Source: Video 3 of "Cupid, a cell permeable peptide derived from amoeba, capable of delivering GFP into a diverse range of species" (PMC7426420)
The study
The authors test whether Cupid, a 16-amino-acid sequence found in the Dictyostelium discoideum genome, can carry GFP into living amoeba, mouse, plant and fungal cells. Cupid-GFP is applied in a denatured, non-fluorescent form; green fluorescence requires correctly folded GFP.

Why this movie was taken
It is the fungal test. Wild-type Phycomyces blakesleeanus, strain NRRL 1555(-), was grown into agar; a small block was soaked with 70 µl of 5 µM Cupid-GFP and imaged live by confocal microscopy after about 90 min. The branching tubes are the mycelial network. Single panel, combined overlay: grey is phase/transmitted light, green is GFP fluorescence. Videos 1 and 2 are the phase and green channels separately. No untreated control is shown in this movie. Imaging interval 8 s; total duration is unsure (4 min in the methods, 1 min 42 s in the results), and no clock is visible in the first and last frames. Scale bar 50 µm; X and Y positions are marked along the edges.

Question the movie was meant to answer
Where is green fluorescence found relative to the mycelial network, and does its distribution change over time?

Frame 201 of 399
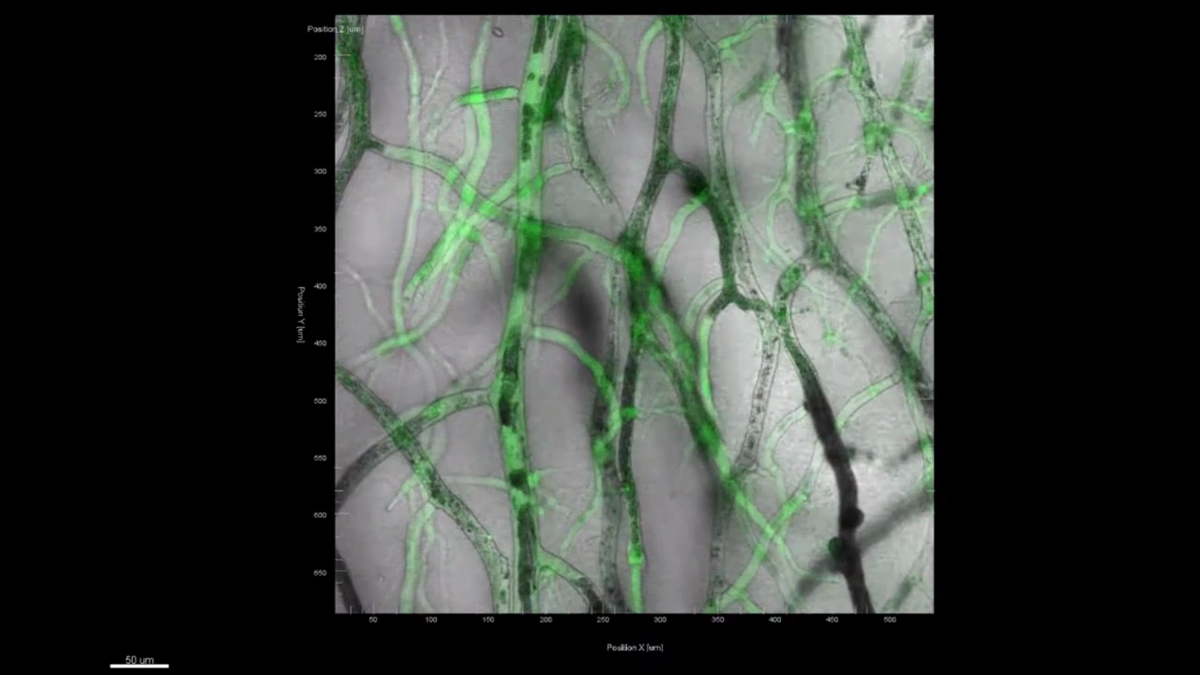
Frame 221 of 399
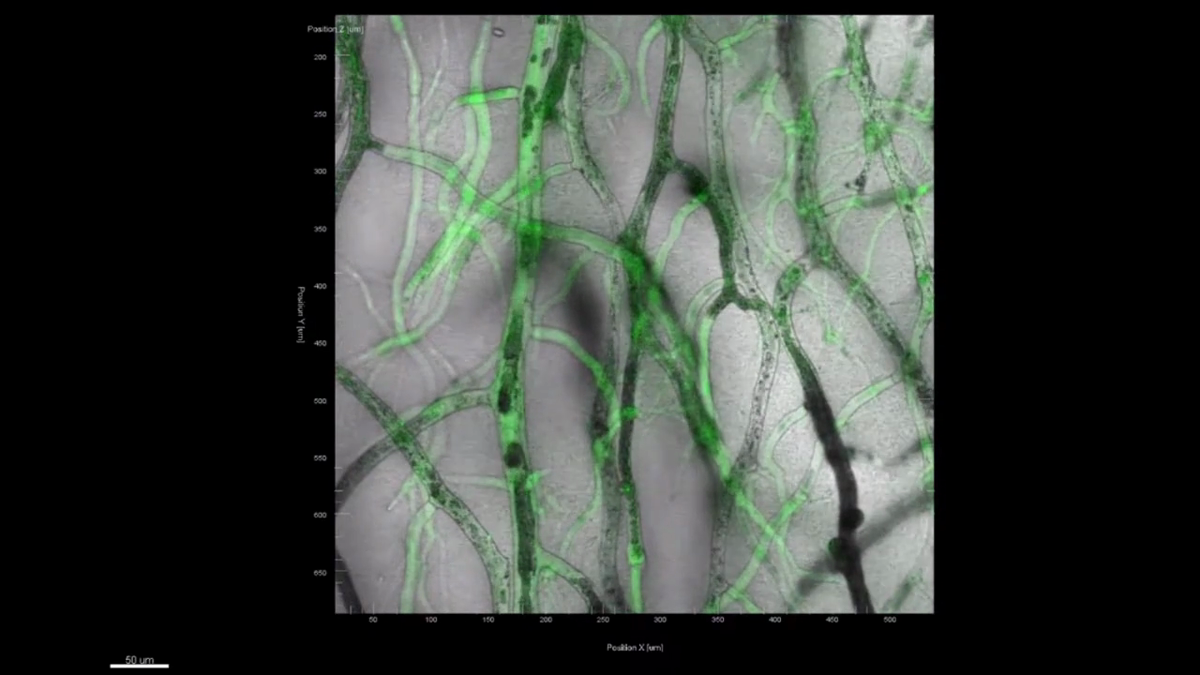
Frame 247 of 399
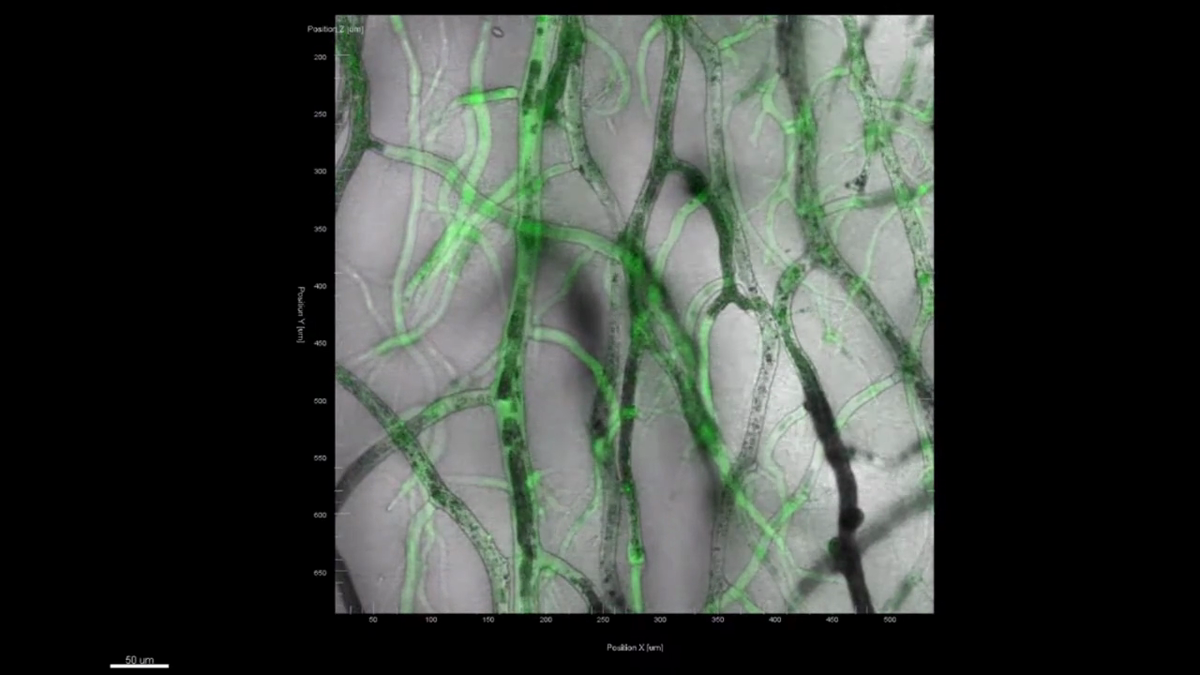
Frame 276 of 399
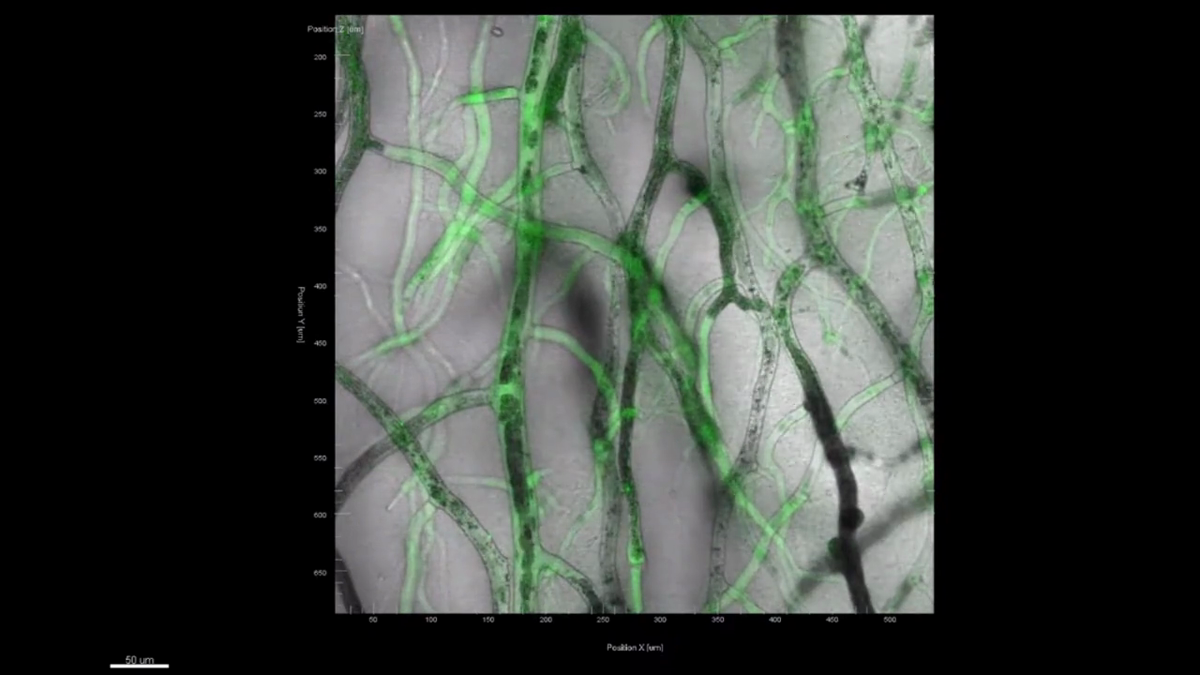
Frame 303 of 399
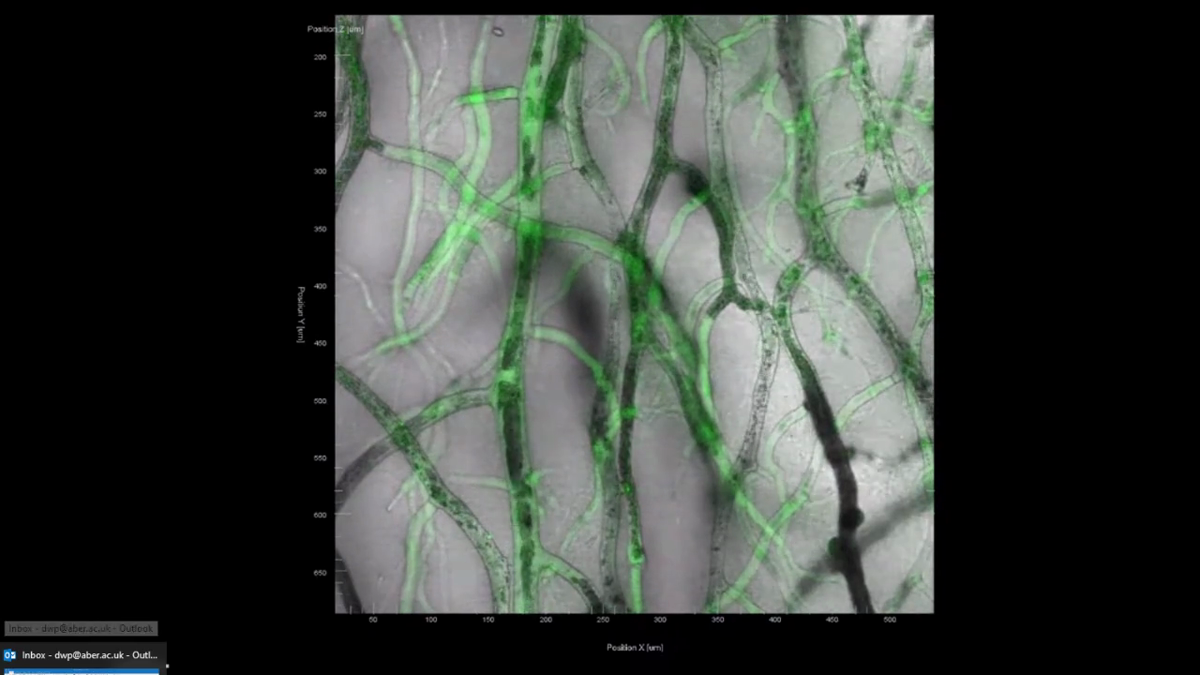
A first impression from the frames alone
A moving cytoplasmic gap shrinks and does not re-expand after leaving the swelling, so cytosol and organelles may move at different rates. Seen: the gap is roughly 40 µm long around 192-201, about 20 µm by 247 and about 10-15 µm by 276-327. It remains a thin, fading band by the upper side branch through 357-395. Inference: if all contents of this lane moved together and slowed only because the tube widens, the gap should lengthen again in the narrower tube. It stays thin. The cytosol in the gap has therefore probably leaked past the bodies or into the return lane, while the organelle column compacts. This weakens the notes' simple explanation of constant throughput in a wider tube and favours bodies being driven through cytosol, or a lasting traffic jam.

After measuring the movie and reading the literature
Fluid gaps shrink crossing a swollen fungal tube
In one living fungal tube, two of two tracked fluid gaps between streaming organelle clumps shrank at a bulge; one lengthened again and the other stayed thin until the movie ended, as the flow itself would largely predict, so the thin gap does not show that fluid and organelles move independently.

Phycomyces hyphae carry dense organelle clumps separated by clear cytosol. In the wide trunk they move up in a core while other bodies move down beside it. The first reader followed one clear gap through a swelling and proposed that its cytosol leaked away because the gap never lengthened again.

The shrinkage is real. In straightened movies the gap is about 41 um long below the swelling, 10 um in phase (12 in GFP) inside it, and 10-12 um (12-15 in GFP) until the end. Two of two tracked gaps shrink there. Thresholds hardly matter; the right-hand side is noisier. Fading of the gap is largely general signal loss, 45% over mostly static hyphae.

The argument from lack of re-expansion does not hold. An earlier gap fell from over 50 to 18 um, then grew to 25 um where the reported gap ended and 33 um further on, so only one of two stays thin. I then carried the edges forward with the measured, time-resolved organelle speed. This predicts the earlier gap's final length (33.8 against 32.8 um), the length of the organelle column between the gaps (103.8 against 107.7), and almost no lengthening of the reported gap by the end (19.0 to 20.3 um). The flow slows about twofold in the swelling and slows somewhat with time; the reported gap had barely left the slow zone.

Something remains. The reported gap is about half its predicted length, and the earlier one also dips below prediction inside the swelling before recovering. Assuming a round core, volume falls 53% and 71% in the two gaps against 22% in the one column. That is compatible with fluid passing into the neighbouring lane, and at least one edge body does reverse direction near the swelling. But the data are one optical plane, core width is an estimate, the speed window smooths sharp gradients, and the speeds come from the same organelles that form the gap edges. Where fluid went, and whether it moves at its own speed, is untested: there is no cytosol tracer or z-stack.

A lasting jam is not supported, since upstream speed persists and the column lengthens again, though its transit takes longer downstream, 59 to 86 frames.

The paper reports two-way bulk flow, shows stills in Fig 5, and measures none of this; its timing is contradictory, so speeds are per frame. Two-way flow consistent with incompressibility is known in mycorrhizal hyphae. What is left is a small observation in one hypha, mostly ordinary streaming kinematics with one unexplained residue.

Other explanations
1. Slowing in space and time alone, no extra loss (15%). For: predicts gap A at the end, the column, and B's lack of marked re-expansion. Against: gap B is about half the predicted length from frame 136 on.

2. Optical-section effect: clumps change shape or depth in the swelling (15%). For: single plane; A's shortfall is temporary, as geometry would give. Against: phase and GFP agree, on the axis and left of it. Not excluded.

3. Bodies driven through cytosol at a different speed, or a lasting traffic jam, as the first reader favours (5%). For: gap volume falls more than column volume (2 gaps, 1 column). Against: A re-expands; upstream speed stays about 2.6-2.7 px/frame after frame 150; the column lengthens again from 90 to 105 um. A mild slowing is real: column transit grows from 59 to 86 frames between S500 and S350.

4. Loss into the side branch at the swelling: branch kymographs show no clear flow away, weak data; cannot tell.

5. Signal loss or repeated frames: rejected for length (phase shows it; distinct images used); signal loss accounts for the fading.

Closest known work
Nearest opened: PMC11882455 (passages): simultaneous two-way cytoplasmic flow in open mycorrhizal hyphae by kymographs, with velocity statistics consistent with incompressible flow. Same: two-way flow in a hyphal network of one continuous cytoplasm. Left as new: only the length history of clear gaps between organelle clumps across one swelling, in one hypha.

PMC2694278 (opened): Neurospora streaming up to 60 um/s, limited by septal plugs; septate, no gaps.

PMC7426420 (source, opened): two-way bulk organelle flow in this movie, unmeasured.

PMC4591342 (not opened; abstract): plant cells where one myosin compartment moves faster than a cytosol flow tracer.

PMC9637149 (not opened): Phycomyces lipid droplets; abstract excerpt mentions no flow.

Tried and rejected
My earlier argument that the halved delay of gap B shows fluid loss was too strong: it assumed steady flow, and the flow slows with time. A time-resolved prediction accounts for part of B, nearly all of A's final length, and the column. First crops missed the trunk. The first GFP track of gap B failed and was redone. Wall detection was erratic (10.6-28 um), so the moving-core width is used, itself uncertain under the crossing hypha at S240-310. Branch kymographs were too weak for a flux. Clear areas depend on chosen lane limits. Ten searches found no report of this.

